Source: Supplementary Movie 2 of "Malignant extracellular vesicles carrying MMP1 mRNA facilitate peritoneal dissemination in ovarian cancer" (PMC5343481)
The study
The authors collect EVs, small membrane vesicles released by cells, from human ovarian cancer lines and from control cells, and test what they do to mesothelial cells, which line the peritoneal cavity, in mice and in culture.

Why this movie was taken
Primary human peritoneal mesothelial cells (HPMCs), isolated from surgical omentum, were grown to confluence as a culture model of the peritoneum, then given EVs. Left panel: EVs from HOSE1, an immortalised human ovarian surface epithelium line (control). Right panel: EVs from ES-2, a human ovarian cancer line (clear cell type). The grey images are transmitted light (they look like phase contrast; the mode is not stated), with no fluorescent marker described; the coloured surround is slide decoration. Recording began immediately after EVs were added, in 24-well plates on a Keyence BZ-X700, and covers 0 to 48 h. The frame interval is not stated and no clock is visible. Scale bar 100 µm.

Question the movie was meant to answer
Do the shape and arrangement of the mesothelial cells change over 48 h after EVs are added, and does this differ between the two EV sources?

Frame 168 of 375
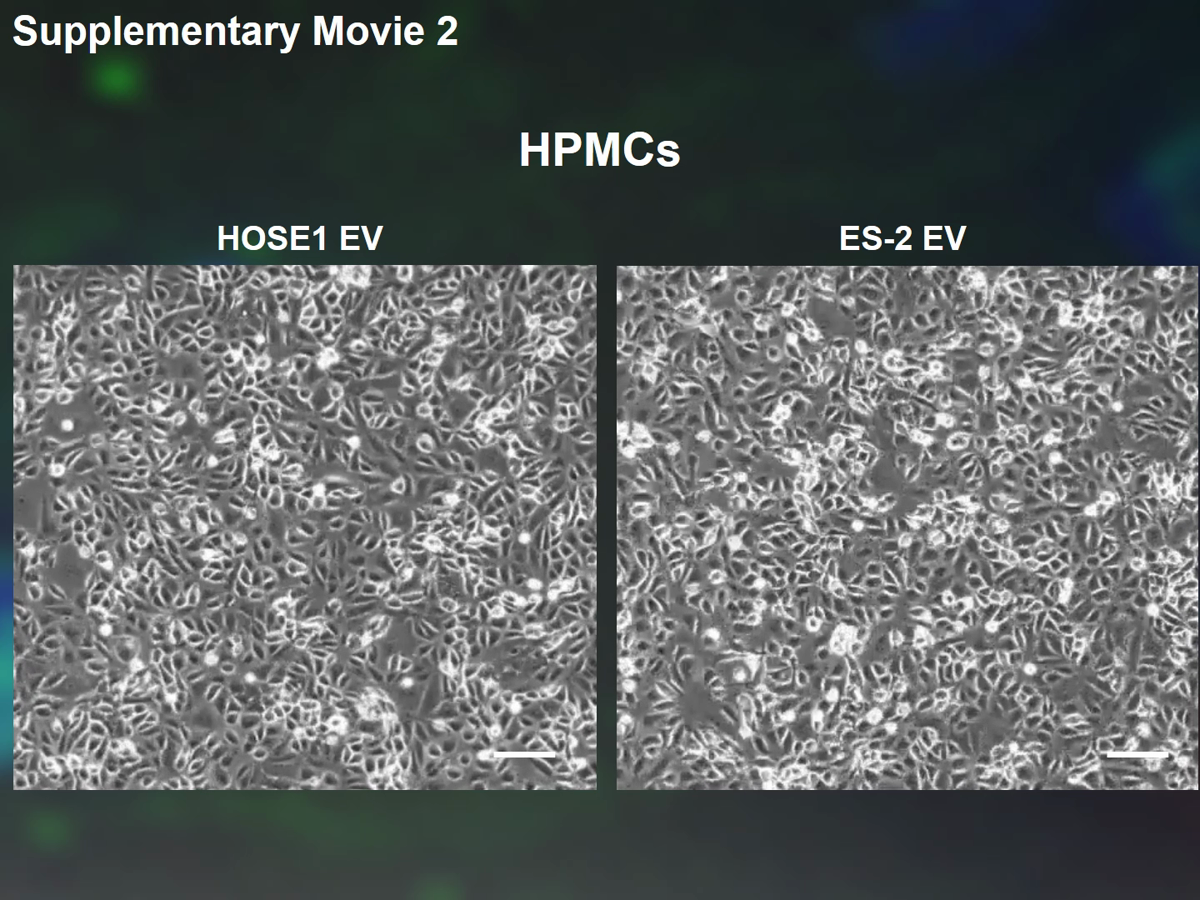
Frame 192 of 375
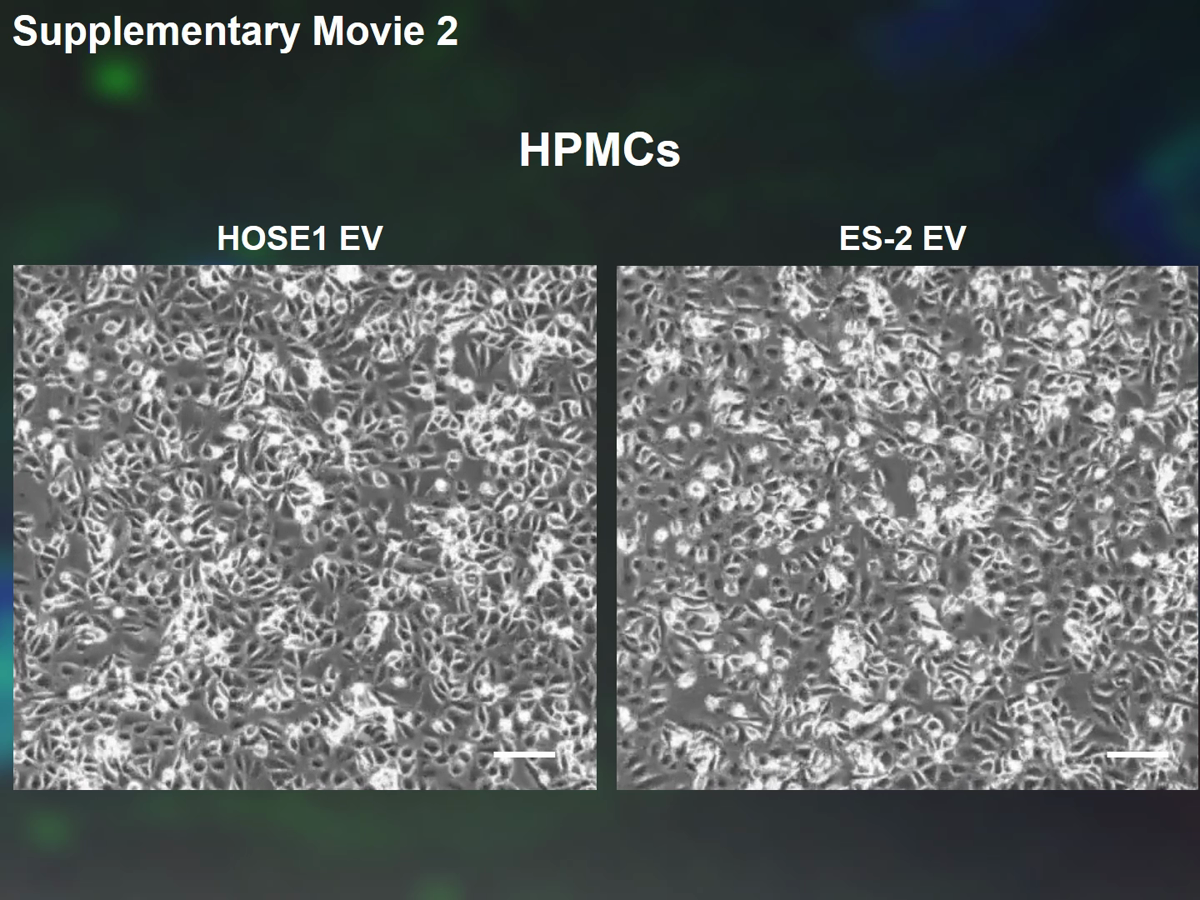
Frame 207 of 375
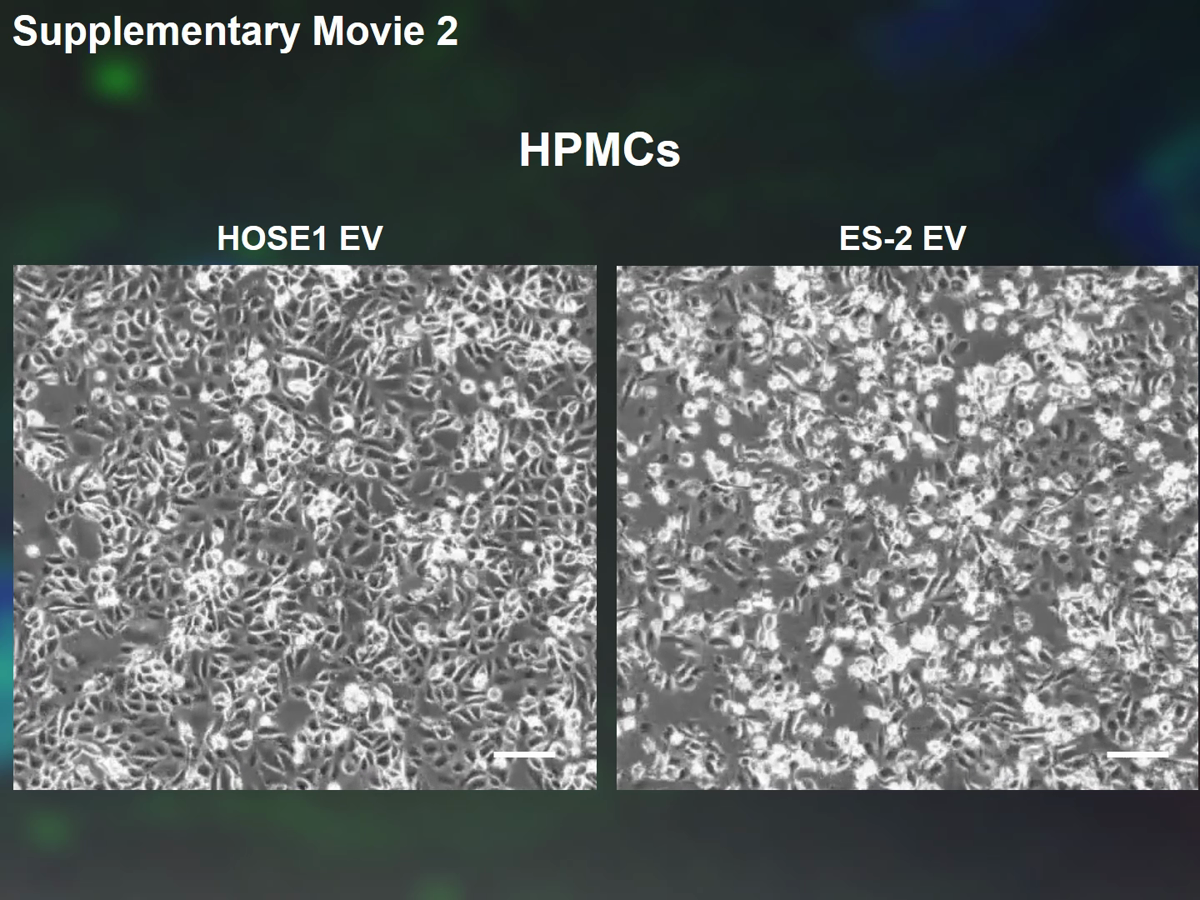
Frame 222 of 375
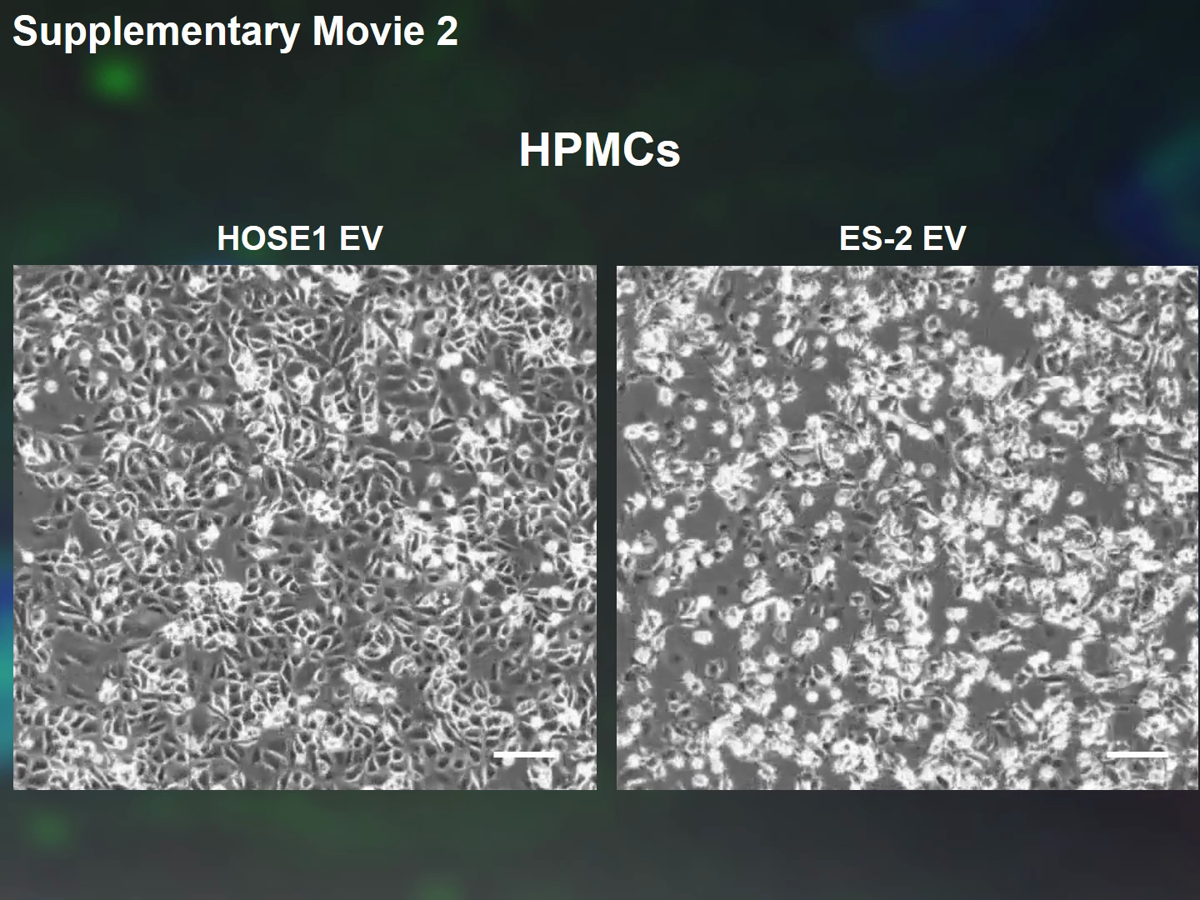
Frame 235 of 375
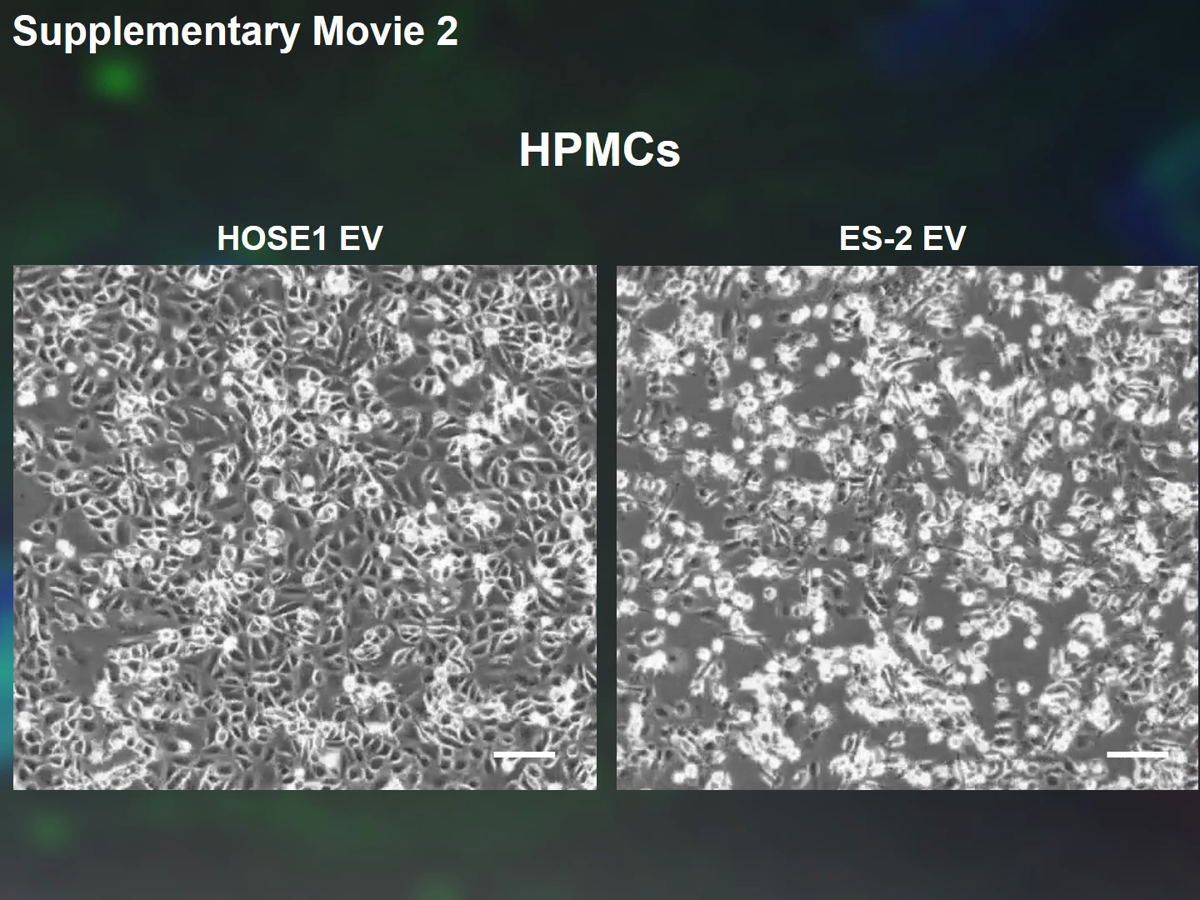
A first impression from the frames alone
Field-wide loss of spreading begins abruptly after about 9-10 h in which both cultures cluster alike. Seen: at frame 192 both sheets are clustered to a similar extent. By frames 201-211 ES-2-EV mesothelial cells have rounded or retracted across the whole field, while the HOSE1-EV cells hold their state. Gaps do not spread outward from one site; cells fail in many places within a few hours. Established: EV cargo that needs uptake, signalling or translation would act with a delay. Inference: cells may cross a common threshold, for example through accumulated protease, falling adhesion or secreted death ligand, or an early rounding group may tip its neighbours through lost tension. The final divergence is probably the paper's own result; the lag followed by a near-synchronous switch is the less explained part. A medium or handling event in one well could look the same.

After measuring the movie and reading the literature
Cancer vesicles round mesothelial cells after eight hours
In the one filmed well given cancer-cell vesicles, mesothelial cells were about as clustered as in the one control well from about 5 to 9 hours, then rounded up across most of the field over the next 3-5 hours, while bare gaps went on growing slowly for more than a day.

What cannot be settled comes first. The movie has one field per arm, no EV-free well, and no dose, wash-out or inhibitor series. It can show when the ES-2 sheet changed, not why.

A mesothelial sheet given ovarian cancer vesicles should fail in some order in time. The figures I viewed show only endpoints: gaps at 48 h, raised MMP1 and raised caspase activity. The movie holds the order. After a still slide there are 73 images, and the sister movie has 144 steps over the same stated 48 h, so the steps are probably 40 and 20 min.

The main observation stands in 1 of 1 ES-2 field. Round cells number 158 (ES-2) and 152 (HOSE1) at 8.7 h, then 234 and 159 at 10.7 h. The wells cannot be told apart by brightness from 5.3 to 9.3 h and can from 10 h. Over that step 39 of 56 ES-2 patches brighten clearly, against 13 of 56 control patches; 7 ES-2 patches fell. 

Several results narrow it. The lag is not silent: the ES-2 well leads at 0.7-3.3 h, then falls level. Onset is 6.3 h by cell count and about 8 h by brightness. The control changes slope at 7-9 h as well, and after 20 h it rounds in larger numbers than ES-2 ever does, yet opens no comparable gaps. ES-2 gaps creep from 4% to 28% over more than 30 h. Patch times scatter more than a synchronous sheet would and no less than in the control. So 'abrupt switch' is too strong: rounding speeds up within a few hours, gaps grow gradually.

No front was found, but only slow left/right or top/bottom fronts are excluded. Neighbouring patches are coupled, but about equally in both wells, so tipping by neighbours has no specific support.

The likeliest account is ordinary: uptake, altered secretion and signalling, then lost adhesion. Uptake is similar for both vesicle sources, and vesicles are inside cells by 6 h. MMP1 mRNA is up by 12 h, though measured then only in MeT-5A. MeT-5A cells elongate within hours, so the lag is not general. Delayed monolayer failure is known with sickle-cell vesicles and a metalloproteinase preparation. A condition peculiar to the ES-2 well remains possible. What is left as new is the time course, from one field.

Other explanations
1. Well-specific condition or event (medium, EV-pellet contaminants, density, evaporation), about 25%. For: one field per arm; wells differ already at 0.7 h. Against: the 48 h gap result is described as representative of at least three experiments; no camera jump at onset. Those repeats cover the endpoint, not the timing.
2. Culture stress common to both wells but reached or worsened sooner with ES-2 EVs, about 15%. For: both change slope at 7-9 h; HOSE1 rounds in larger numbers at 20-36 h. Against: HOSE1 opens no comparable gaps.
3. Sharp shared threshold, a sub-version of the main account: weakened by checks, not excluded.
4. Neighbour tipping: no ES-2-specific support. Neighbour coupling is much the same in HOSE1 (0.204) and ES-2 (0.233), and at other times; moving clusters would give it. The test caught an injected coupling of 0.1 per step in 30 of 30 runs, 0.05 in 63%, but against a shuffled background without natural clustering. No single cells were tracked.
5. Imaging artefact, <5%: the shape change is seen directly.

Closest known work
Nearest by effect: PMC5343481 (source, opened), same movie; endpoint only.
Nearest for delayed EV damage: PMC8836895 (opened, passages): sickle-cell plasma EVs open spaces in endothelial monolayers, with little effect until 24-48 h. Differs in cell, EV source, fixed images and longer delay.
Nearest for delayed rounding: PMC3777978 (opened, passages): a metalloproteinase-containing bacterial secretome on confluent endothelium gives little change within 6 h, then retraction, rounding and detachment evident at 24 h. No EVs.
PMC7968157 (opened, passages): ovarian cancer EVs make MeT-5A spindle-shaped at 72 h; no onset timing. PMC8584135 (review, opened, passages): cites the source for mesothelial death. PMC6941040 and PMC7445225 (opened, passages): EV effect on endothelial impedance, EV uptake dose/time; no matching event in the passages.
Left as new: only the time course in HPMCs, from one field.

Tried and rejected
Splice or scale artefact: images advance evenly, apart from brief playback offsets between panels near frames 330 and 348. Camera jump at onset: none. Threshold dependence: none in four thresholds. Patch Moran test as evidence against a wave: dropped for low power, replaced by half-field lags. Neighbour coupling as support for tipping: found in ES-2 but equally in the control, so rejected as specific. The low correlation of the first two ES-2 images is partly a 2-3 px shift, so not used. Per-cell rounding times not attempted: image-to-image correlation is about 0.5-0.6.

